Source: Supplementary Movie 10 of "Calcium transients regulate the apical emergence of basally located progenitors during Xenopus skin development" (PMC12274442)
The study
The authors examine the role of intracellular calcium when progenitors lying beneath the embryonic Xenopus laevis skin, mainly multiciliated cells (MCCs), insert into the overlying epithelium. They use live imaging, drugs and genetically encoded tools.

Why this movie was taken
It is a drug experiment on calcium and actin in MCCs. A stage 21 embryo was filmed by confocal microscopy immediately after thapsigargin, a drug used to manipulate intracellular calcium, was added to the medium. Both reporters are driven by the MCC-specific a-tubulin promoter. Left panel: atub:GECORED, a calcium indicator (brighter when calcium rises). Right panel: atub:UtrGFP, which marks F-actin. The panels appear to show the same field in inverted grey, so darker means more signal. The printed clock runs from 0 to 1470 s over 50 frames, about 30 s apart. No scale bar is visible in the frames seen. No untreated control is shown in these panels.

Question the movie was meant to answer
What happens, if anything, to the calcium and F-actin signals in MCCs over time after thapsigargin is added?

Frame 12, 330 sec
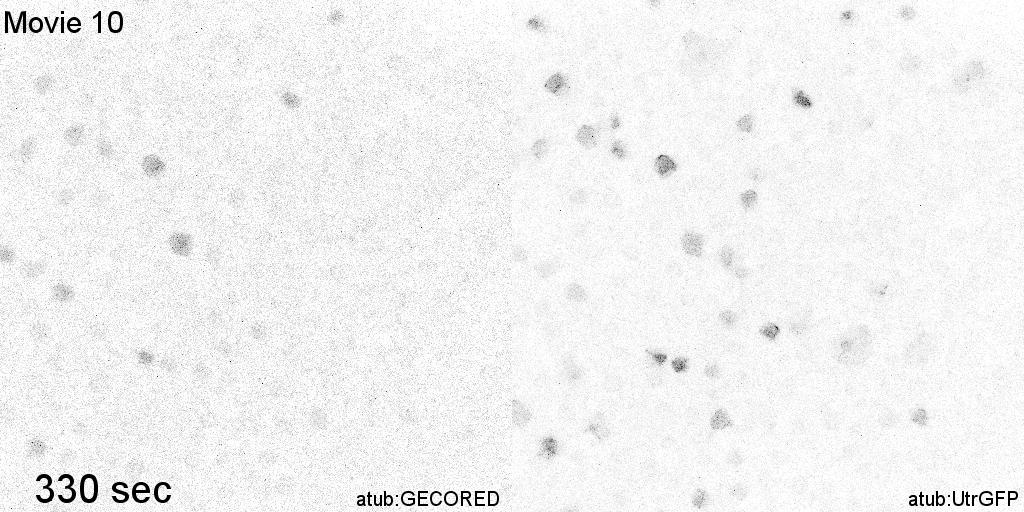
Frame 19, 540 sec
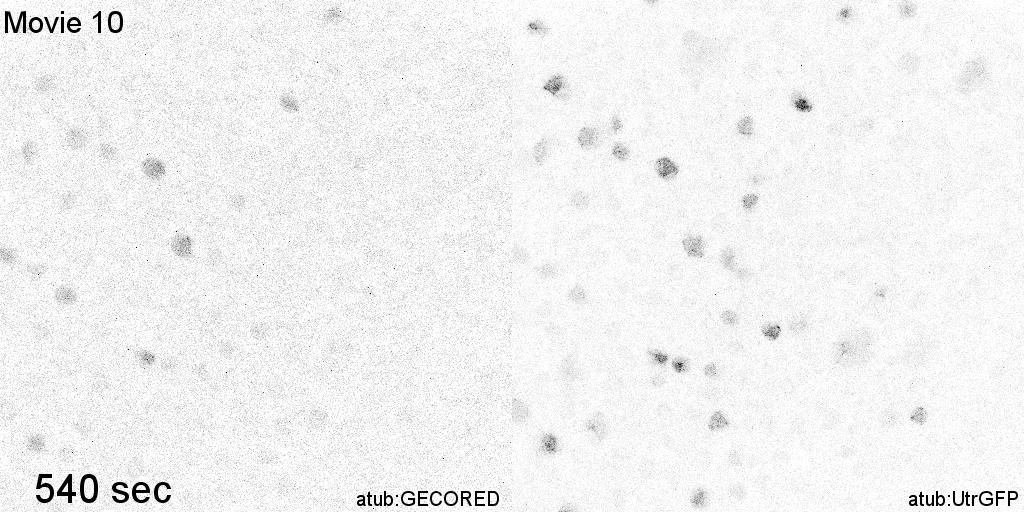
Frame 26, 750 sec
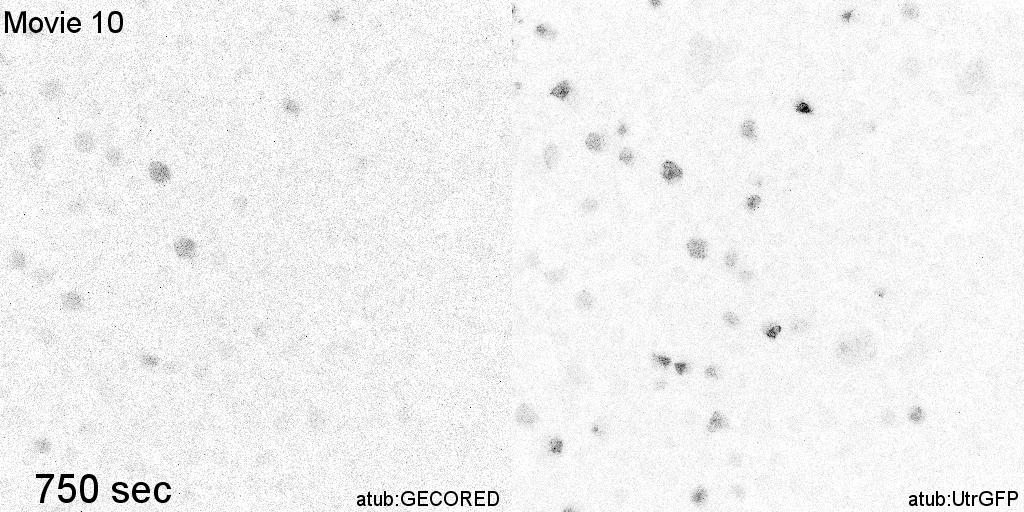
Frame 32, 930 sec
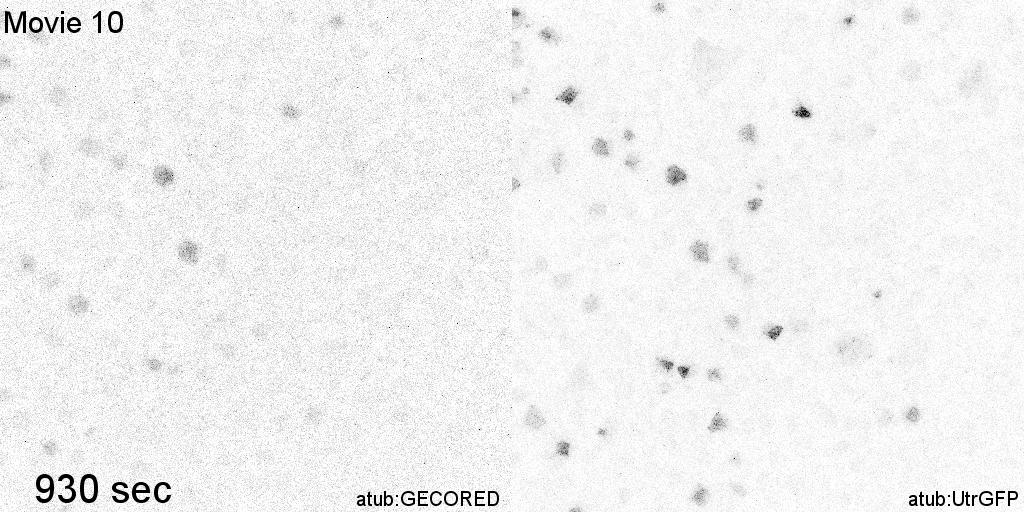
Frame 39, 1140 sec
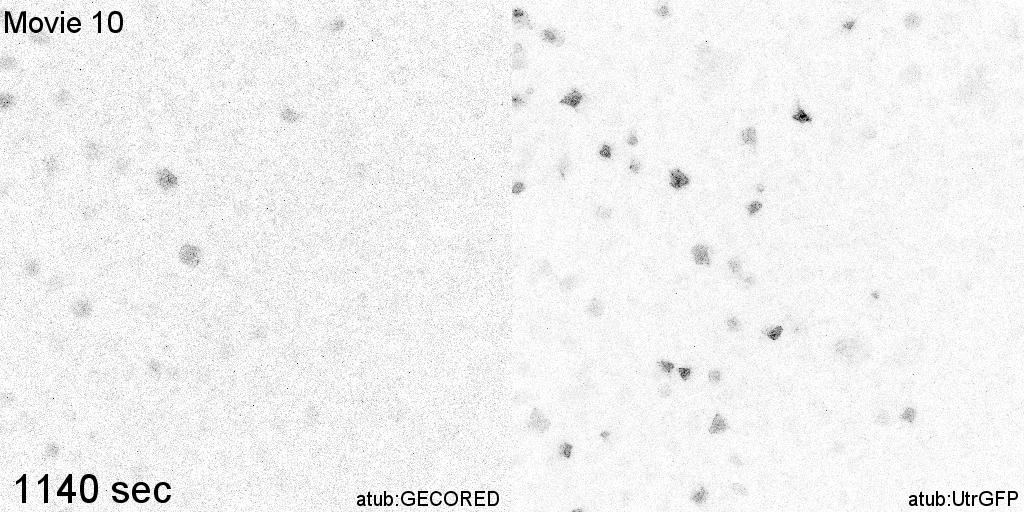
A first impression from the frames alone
MCCs compact their F-actin one at a time, with latencies of about 5 to over 20 minutes after the drug. Frames: individual MCCs turn from broad or armed UtrGFP shapes into small dense wedges or dots within a few minutes each. They do so at very different times (about 330-480 s, by 750 s, 1020-1140 s, 1110-1290 s and after about 1140 s) while close neighbours barely change, and no new GECO-RED rise is visible at the transition. Knowledge: a directly calcium-triggered contraction would usually follow the calcium rise closely. Inference: each cell may cross a threshold set by store depletion, myosin activation or insertion stage, giving a delayed switch-like response rather than a graded one. Loss of position in depth by single cells is the main rival.

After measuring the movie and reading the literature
Actin collapses late in a few drug-treated cells
In one frog embryo given a drug that raises calcium within about five minutes, actin in the future ciliated skin cells first spreads and then tightens, and in 2 of 20 tracked cells (plus one cut by the image edge) it collapsed into a small dot 18 to 21 minutes after the drug with no new calcium rise visible, though whether the drug caused these late collapses is untested.

What is missing comes first. There is one treated embryo, no stage-matched vehicle movie, no z-stack, no myosin inhibition. So the collapses below are seen; that the drug causes them, and how, is untested.

Thapsigargin blocks refilling of the calcium store. The MCC calcium reporter reached half its rise at a median of 210 s. Actin responded more slowly, in two parts.

First, a shared course in the 20 tracked MCCs: UtrGFP patches broadened and dimmed (median area 1.17x, peak 0.83x at 270 s), then tightened to about 0.7x area by 20 min. The paper plots the intensity side in Fig. 6E as apical enrichment. The early dip resembles calcium-mediated actin reset, though focus may contribute.

Second, 5 of 20 cells showed an area step of 0.52-fold or less, spread over 390-1260 s, and 4 of those 5 kept their summed UtrGFP. Two of 20 collapsed late, at about 1140 and 1260 s; a clipped cell at the margin did so between 1080 and 1290 s. In the two late cells the GECO footprint stayed broad (0.86 and 0.91 of its area) while UtrGFP area fell to 0.38 and 0.46. This indicates actin condensing inside a cell that remains there. Of the first reader's five examples, three hold; the star cell lost signal, and the densest cell largely recovered from early broadening.

No new calcium rise appeared at the two late collapses at 30 s sampling, and GECO timing did not predict compaction timing (rho = -0.13, p = 0.57, 20 cells).

Measurements against: cell 11 declines slowly before collapsing and fits a sharp sigmoid poorly; cell 34's area also steps upward by 1.73; summed GECO falls to 0.75 and 0.85 across the late collapses, so early toxicity is possible. A star-to-dot change occurs without thapsigargin in a 2APB-treated cell. Supplementary Fig. 7C shows that depth alone can turn an MCC disc into a wedge. In untreated Movie 11, 15 of 16 spots lacked such a step, but the embryo is stage 24.

Fig. 6D contains one more case after the movie ends: diffuse at 25 min, a dot at 30 min. The paper does not comment.

The nearest known result is immediate, reversible, myosin-dependent MCC contraction after a calcium burst. What is left as new is the delay and spread in a few cells. A threshold or "switch" is inference, and does not describe the other 15 of 20.

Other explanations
1. Optical section or cell shifting in depth (15% for the late collapses; higher for the shared early broadening). For: Supplementary Fig. 7C shows an MCC as a small triangle apically and a broad disc deeper, so a depth shift alone could turn a disc into a wedge; the star cell and cells 6, 10 and 15 lose summed signal (0.86-0.90). Against: summed signal conserved and GECO footprint still broad in cells 11 and 34, peak up 1.8-2.0-fold, neighbours unaffected. The GECO test assumes that both channels view the same depth.
2. Normal emergence dynamics, not the drug (20%). For: the 2APB-treated star of Movie 5 condenses (area about 142 to 80) and re-extends without thapsigargin. Against: no disc-to-dot collapse in untreated Movies 9 and 11, but stage and cell number do not match.
3. Early drug toxicity, death or extrusion (15%). For: GECO falls from 25 to 13 in cell 11, and its summed signal to 0.75 across the collapse. Against: cell 34 keeps much of its GECO (30 to 23), and neither cell disappears by 1470 s. No death or membrane marker.
4. Display or acquisition artefact (under 5%). The step is at frame 26 and affects the whole field.

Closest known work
Nearest: PMC11942550 (opened). Optogenetic calcium entry in Xenopus MCCs gives immediate apical contraction, then relaxation, strongly reduced by blebbistatin. Same: cell type, calcium-to-contraction link. Left as new: delay of many minutes, spread between cells, collapse to a dot not reversed by the end, with no new calcium rise visible; seen in 2 of 20 cells plus one clipped cell.

PMC12274442 (source, opened): natural transient gives brief actin enrichment and slight area loss, then expansion; mean enrichment after thapsigargin.

PMC5140269 (opened): calcium-mediated actin reset, also with thapsigargin; cortical actin falls and recovers in minutes. Resembles the early dip, not the late collapse.

PMC10482390 (opened): MCC extrusion, at much later stages.

PMC3926280 (opening only): thapsigargin impairs the cytoskeleton in cultured lung cells.

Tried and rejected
Drift and frame-26 step as the cause: rejected. Focus loss by conserved-sum and GECO-footprint tests in all 20 cells: rejected firmly for cells 11 and 34, weakly for 5 and 12 (faint GECO), not for the star cell. New GECO rise at collapse: none at 30 s sampling, while the drug rise is readily seen. GECO timing as predictor, all 20 cells: no correlation. Abruptness by sigmoid against line: sigmoid preferred in all 8 cells tested, but slow in cells 11 and 8. Size of upward steps as a noise guide: 19 of 20 at 1.32 or less; cell 34 reaches 1.73. Untreated controls: no comparable collapse, but unmatched. Movie 1 has no actin reporter. Literature searches: no delayed unsynchronised collapse found; absence from these searches is weak evidence.

